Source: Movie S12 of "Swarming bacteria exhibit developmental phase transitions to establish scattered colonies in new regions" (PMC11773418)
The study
The authors film swarms of Capnocytophaga ochracea, a gliding bacterium of the human mouth driven by the type 9 secretion system, growing without oxygen on agar, and measure local motion by particle image velocimetry (PIV).

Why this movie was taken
It is the quiver plot of the third example swarm on 1% agar (raw film: Movie S3). C. ochracea (ATCC 27872) was inoculated as a 5 µl spot on TSY agar without blood and imaged at 37°C through a stereoscope, one image every 5 min. No raw image is shown, only green arrows on a white grid. Each arrow gives the direction and relative speed of the local light pattern, averaged over a group of neighbouring cells and smoothed over 10 frames; it does not track single cells. Grid points are 8 pixels apart in the analysed images. Single panel; the printed clock runs from 24 to 48 hr after inoculation. No scale bar or arrow key.

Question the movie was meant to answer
Where in the field is there movement, in which directions and how fast, and how does this change over time?

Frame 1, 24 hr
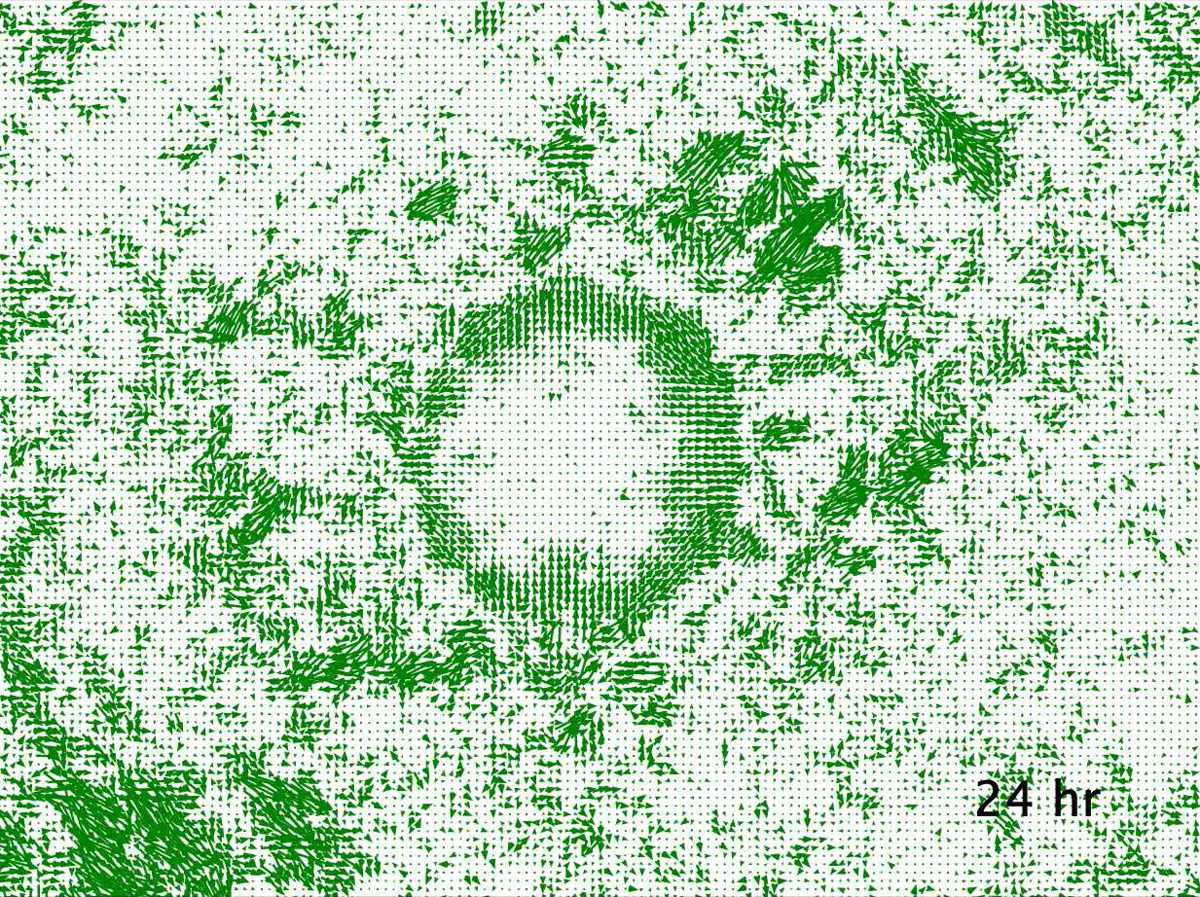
The system is a young colony of *Capnocytophaga ochracea*, slender rods that have no flagella and glide over surfaces. From work mainly on the related *Flavobacterium johnsoniae*, the type 9 secretion system exports adhesins such as SprB, and a proton-driven GldLM motor moves them along the cell so that the rod slides over whatever they grip; *C. ochracea* without the system does not move [PMC9127263]. Packed on moist agar, gliding cells can move as a group while growth adds new cells behind them. The experiment asks where this collective movement arises, which way it runs and how fast, over the second day of anaerobic growth.

At 24 hr a closed ring of radially aligned arrows marks the margin of the dense original spot. Heads point outward at the sides but inward at the top and bottom; since the raw film of this swarm shows the margin creeping outward all round, the plot draws the vertical component upside down, and diagonal arrows must be read mirrored. Growth and gliding cannot be separated here. The interior gives almost no arrows although it is well textured in the raw film, so its cells shift little as a group.

Cells have already spread beyond this margin: patches of long arrows nearby, strongest at the upper right, lie over thin bright bundles that shift in the raw film. The patch in the lower-left corner and the band at the far upper right match no bundle and probably come from drifting light on bare agar.

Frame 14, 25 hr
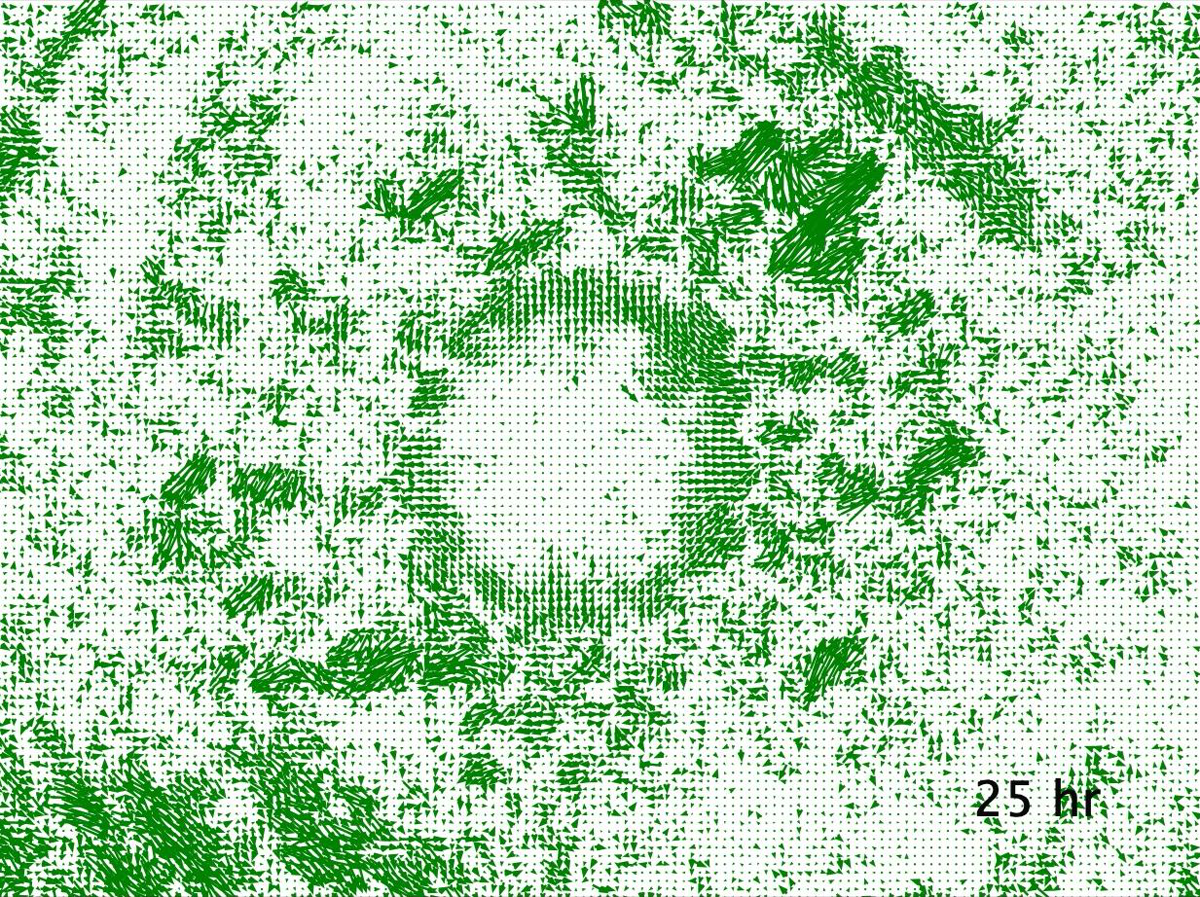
The colony keeps up a slow outward push at its rim, with no clear change of pace. The closed ring of radially aligned arrows persists for about an hour, longer than the 10-frame (50 min) smoothing, so it reflects sustained motion rather than a brief burst. One flank that had mixed directions now lines up more uniformly along the radius, while the ring's diameter hardly grows. That fits cells at the edge spreading slowly, by growth, gliding or both. The centre still gives almost no arrows, so any movement there remains undetectable by this method.

Outside the ring, the patches nearest the colony stay nearly in place while their outlines and directions shift. In the raw film thin bright bundles move under them, probably ridges of packed gliding cells that sweep sideways over short distances, so a thin swarm is active well beyond the dense spot. The large patch in the lower-left corner also persists, but over agar with no visible bundles; drifting illumination or condensation probably biases the PIV there.

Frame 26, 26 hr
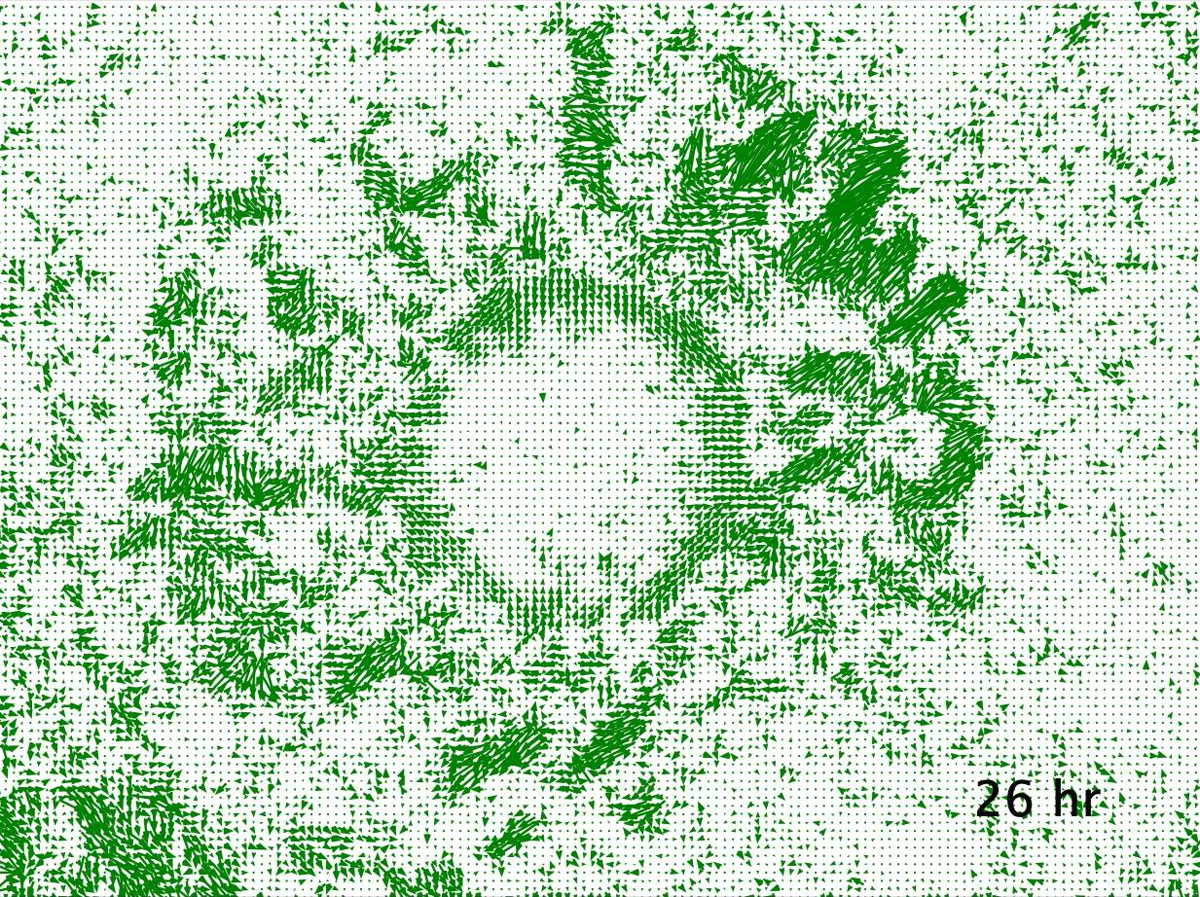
The thin swarm around the dense original spot is becoming organised. Outside the ring, toward the upper right, patches of long arrows strengthen and link into a broken arc roughly concentric with the colony, while a crescent builds steadily on the right flank. A band farther out fades, leaving the agar beyond this arc quieter, as expected if that band was not made by cells.

The arc follows thin bright bundles that shift in the raw film, so it probably marks groups of cells gliding together near the swarm's edge. Many patches on different sides share one diagonal axis. PIV follows a line-like bundle only across its length, so oblique lighting that makes bundles of one orientation stand out could favour one arrow axis without being the source of the motion.

The ring keeps its radial alignment and widens by only about half a grid spacing, though it thins at the upper right. It therefore marks slow creep of the spot's margin rather than the leading edge. The centre remains almost without detectable motion.

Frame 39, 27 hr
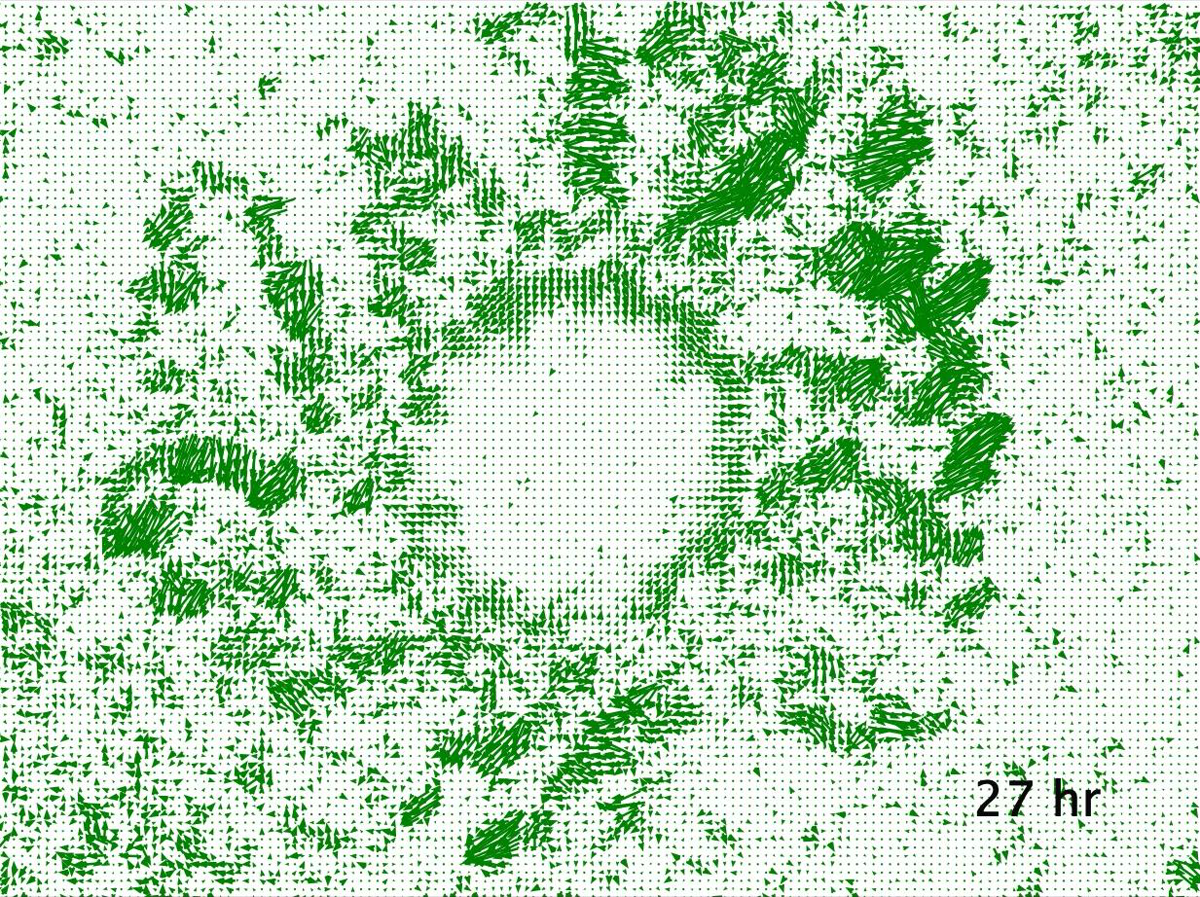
The swarm now appears to be advancing as several separate lobes. The outermost patches on the right flank move outward together by a few grid spacings, and the left flank reaches a similar distance outward. Curved fronts take shape on the left and upper left, and a new one appears at the lower right, while the agar beyond stays comparatively quiet and the lower-left corner calms. This sustained displacement, carried in the raw film by thin bright bundles, fits a real gliding front. The inner ring, by contrast, thins while its radius grows by less than one spacing, so the spot's margin creeps far more slowly than the lobes.

Some bands run radially but carry arrows across their length, as at the top and on the left, so these bundles of cells sweep sideways, as expected where a lobe's flank broadens. Any gliding along a bundle would leave little trace, because PIV sees a line move only across itself. Groups of packed cells gliding in concert, fed by growth, could produce such lobes, probably starting where local moisture or cell density favours movement. The diagonal axis shared by many patches persists, so oblique lighting may still bias which bundles are seen.

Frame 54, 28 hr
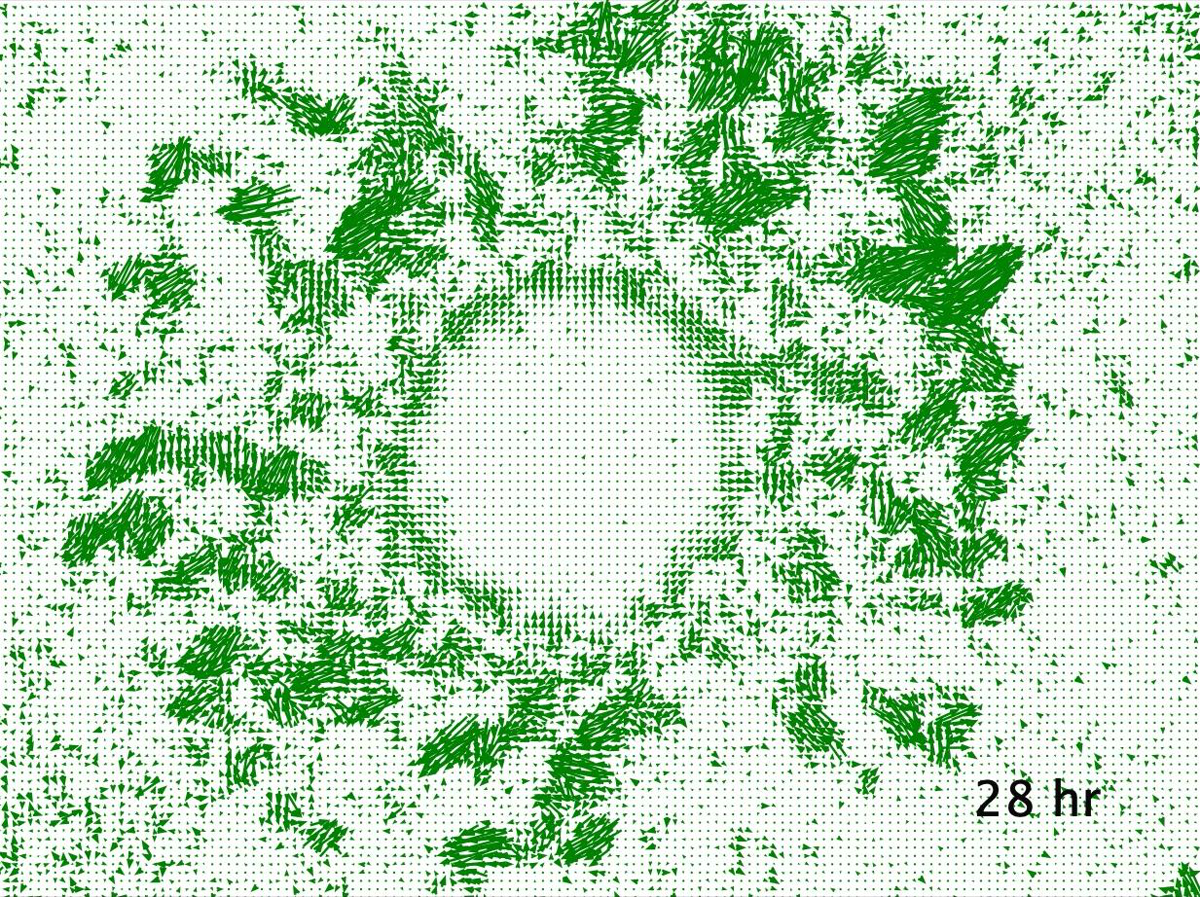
The swarm keeps expanding on several sides, and its outer lobes now mark much of its outline. On the right flank the leading patches advance together by about two to three grid spacings in the hour, slow and steady, and the left lobes gain slightly more. A chain of patches also appears at the lower left, where scattered arrows have subsided. Cells gliding in packed groups, with growth supplying more behind them, remain the likeliest cause.

Behind this front, coordinated motion is reorganising: a long stream at the upper right shortens and breaks into compact patches, while the lower-right crescent divides into two. Probably cell groups turn, merge or jam as local density and moisture change. Neighbouring patches now often point along different axes, so a single lighting bias explains less of the pattern, though the shared diagonal persists in many.

The inner ring keeps its radial arrows and widens by perhaps one spacing at most, consistent with slow creep at the original spot's margin; its centre stays without detectable motion.

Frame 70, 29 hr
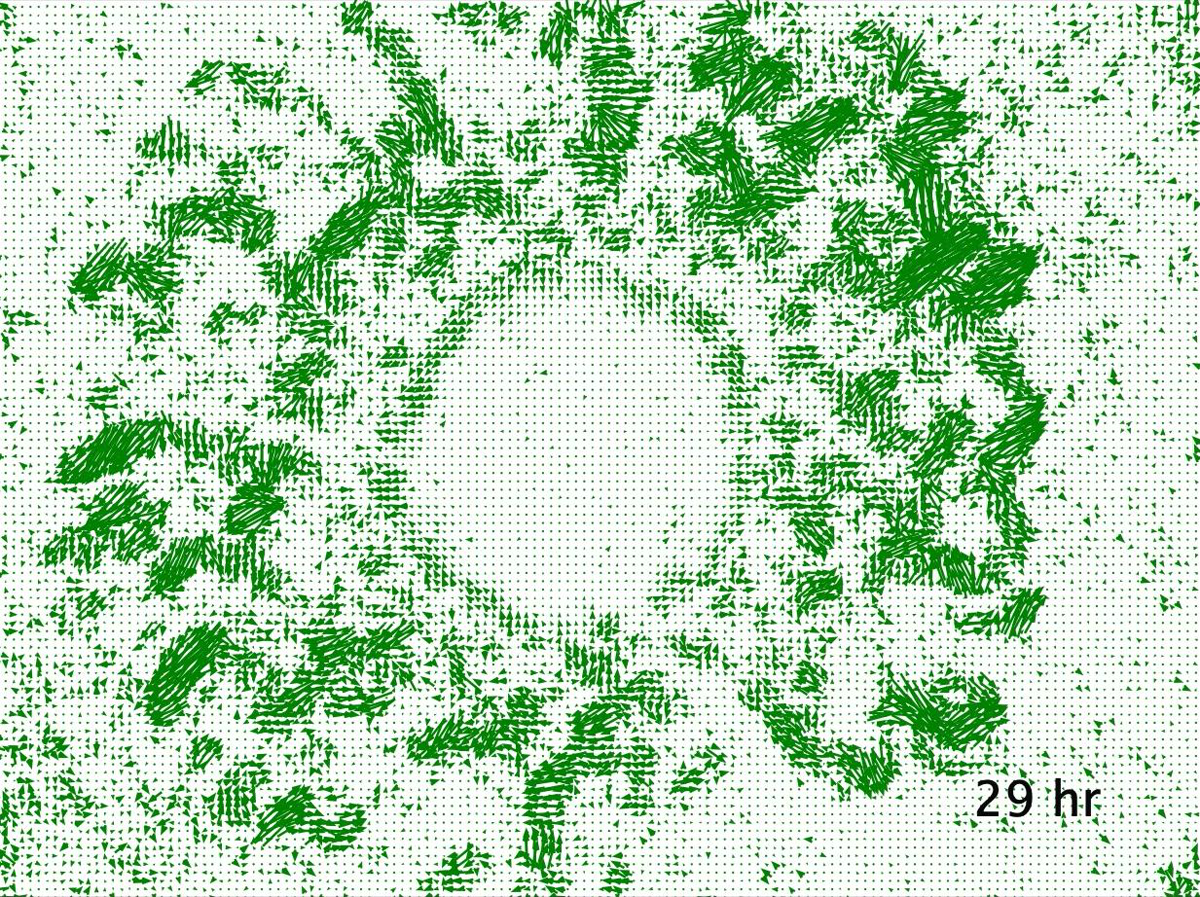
The swarm keeps spreading through separate lobes, whose outlines sweep outward broadside. Left-flank lobes advance about three grid spacings and a lower-left patch lengthens outward, while the right front gains only one or two. Isolated groups at the lower right join into a curved chain. In the raw film such chains are thin bright bundles that move across their own length, which fits the edge of a bulging lobe, with gliding and growth both possible drivers; streaming along the edge cannot be seen this way.

On the right flank, active patches come to enclose a nearly still pocket, and similar pockets lie behind the left fronts. Cells there may have packed too tightly to glide, or may still move as a thin film without shifting any texture PIV can follow. At the lower right, two neighbouring groups on different diagonals are drawn as a V, then fill into one broad patch. With the inverted vertical component, they are two limbs moving apart rather than streams converging, as a small lobe opens.

The inner ring thins further while its radius still grows by less than one spacing, so the original spot's margin creeps on more and more weakly.

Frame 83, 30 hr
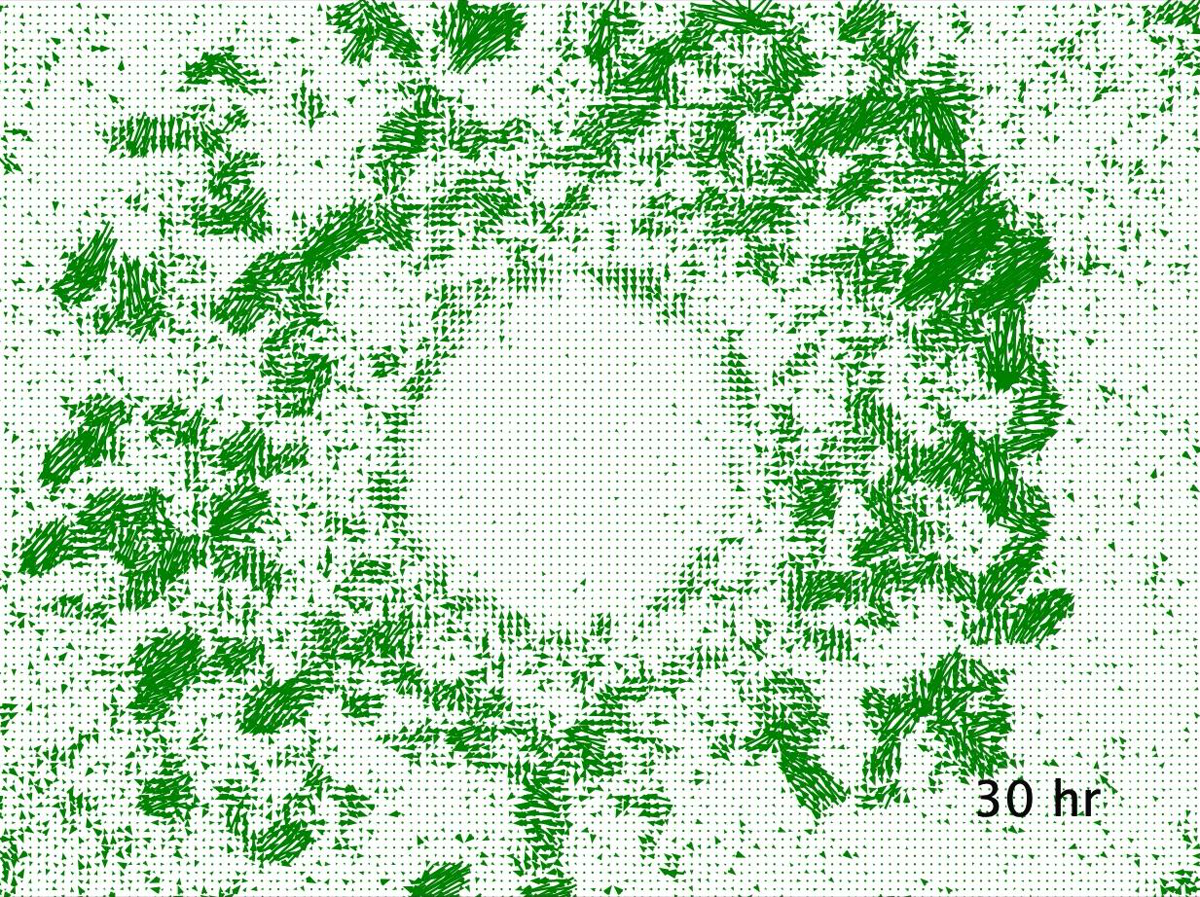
Cells in the right-flank swarm are pushing their lobe outward. Beside the quiet pocket, arrows at the front become radial at the tip, where the plot's inverted vertical component does not matter, and the raw film shows the curved bundle there moving across its own outline. That fits a bulging lobe better than cells streaming round its edge. The front still gains only one or two grid spacings, against about two or three on the left, so arrow length does not measure edge advance directly.

At the lower right, the curved chain breaks and the broad patch opens into an arch around a quieter gap, as its two limbs continue to separate. At the upper right, a large patch thickens as the stream feeding its inner side shrinks. Cell groups are probably merging and dividing as local packing and moisture change, with growth adding cells. The inner ring becomes patchier, and its motion now sits only a fraction of a spacing farther out.

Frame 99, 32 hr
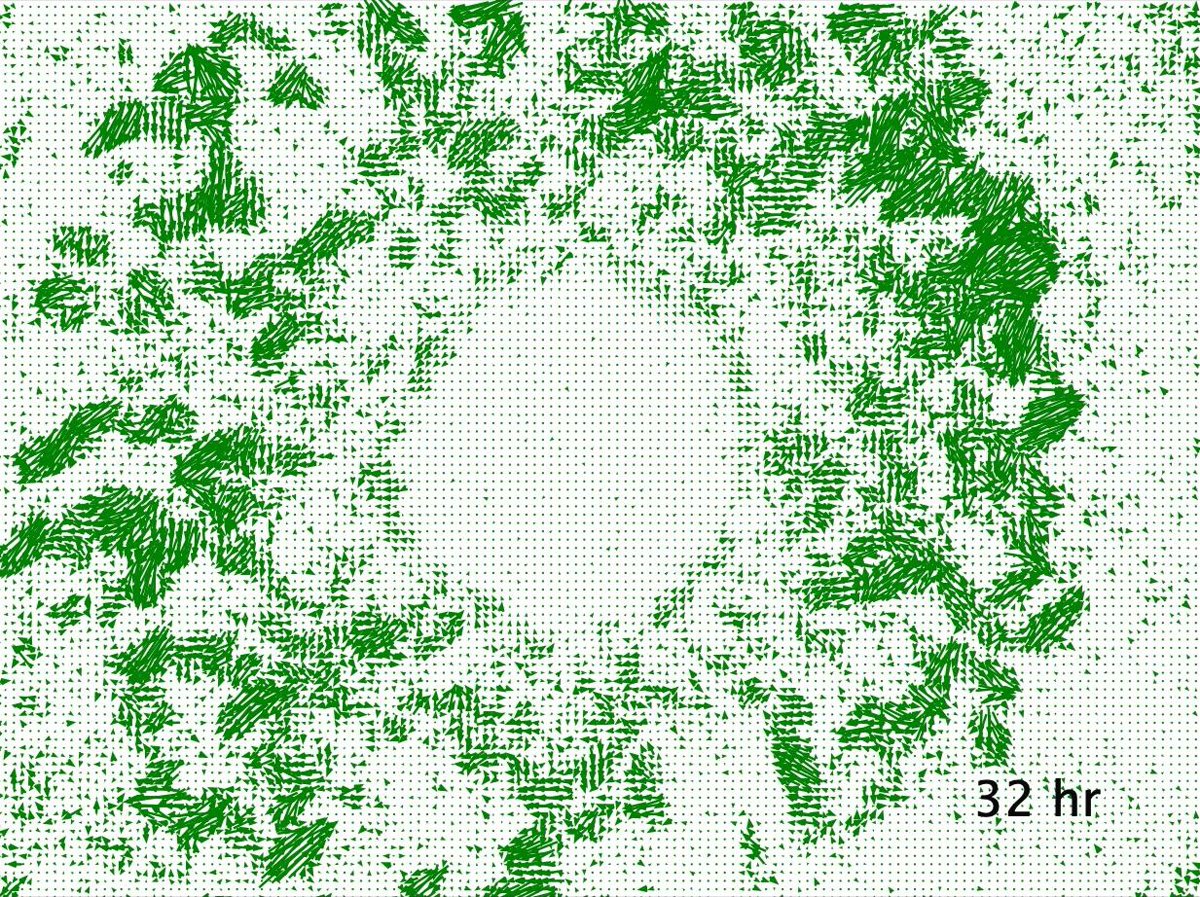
The swarm keeps spreading by lobes while coordinated motion weakens behind them. Left-flank fronts gain about two or three grid spacings and one now meets the field's edge, so further advance there will go unseen. The right-flank tip gains about two, and its arc of arrows condenses into a compact diagonal patch. At the upper right, broken patches merge into a thick, nearly continuous band that barely moves outward, so long arrows still do not predict edge advance.

On the upper left, two separate groups join around a quiet pocket open to the outside; in the raw film its outer side is a curved bundle moving outward, as a widening lobe would show. Just below, two strong groups break into smaller ones with mixed directions, and the radial stream at the bottom spreads into a weaker network. Gliding groups therefore seem to lose alignment as readily as they gain it.

The inner ring fades further, and the zone outside it thins in places. In the raw film bright clumps are accumulating there as motion falls, so cells are probably piling up and settling rather than simply losing the texture that PIV needs.

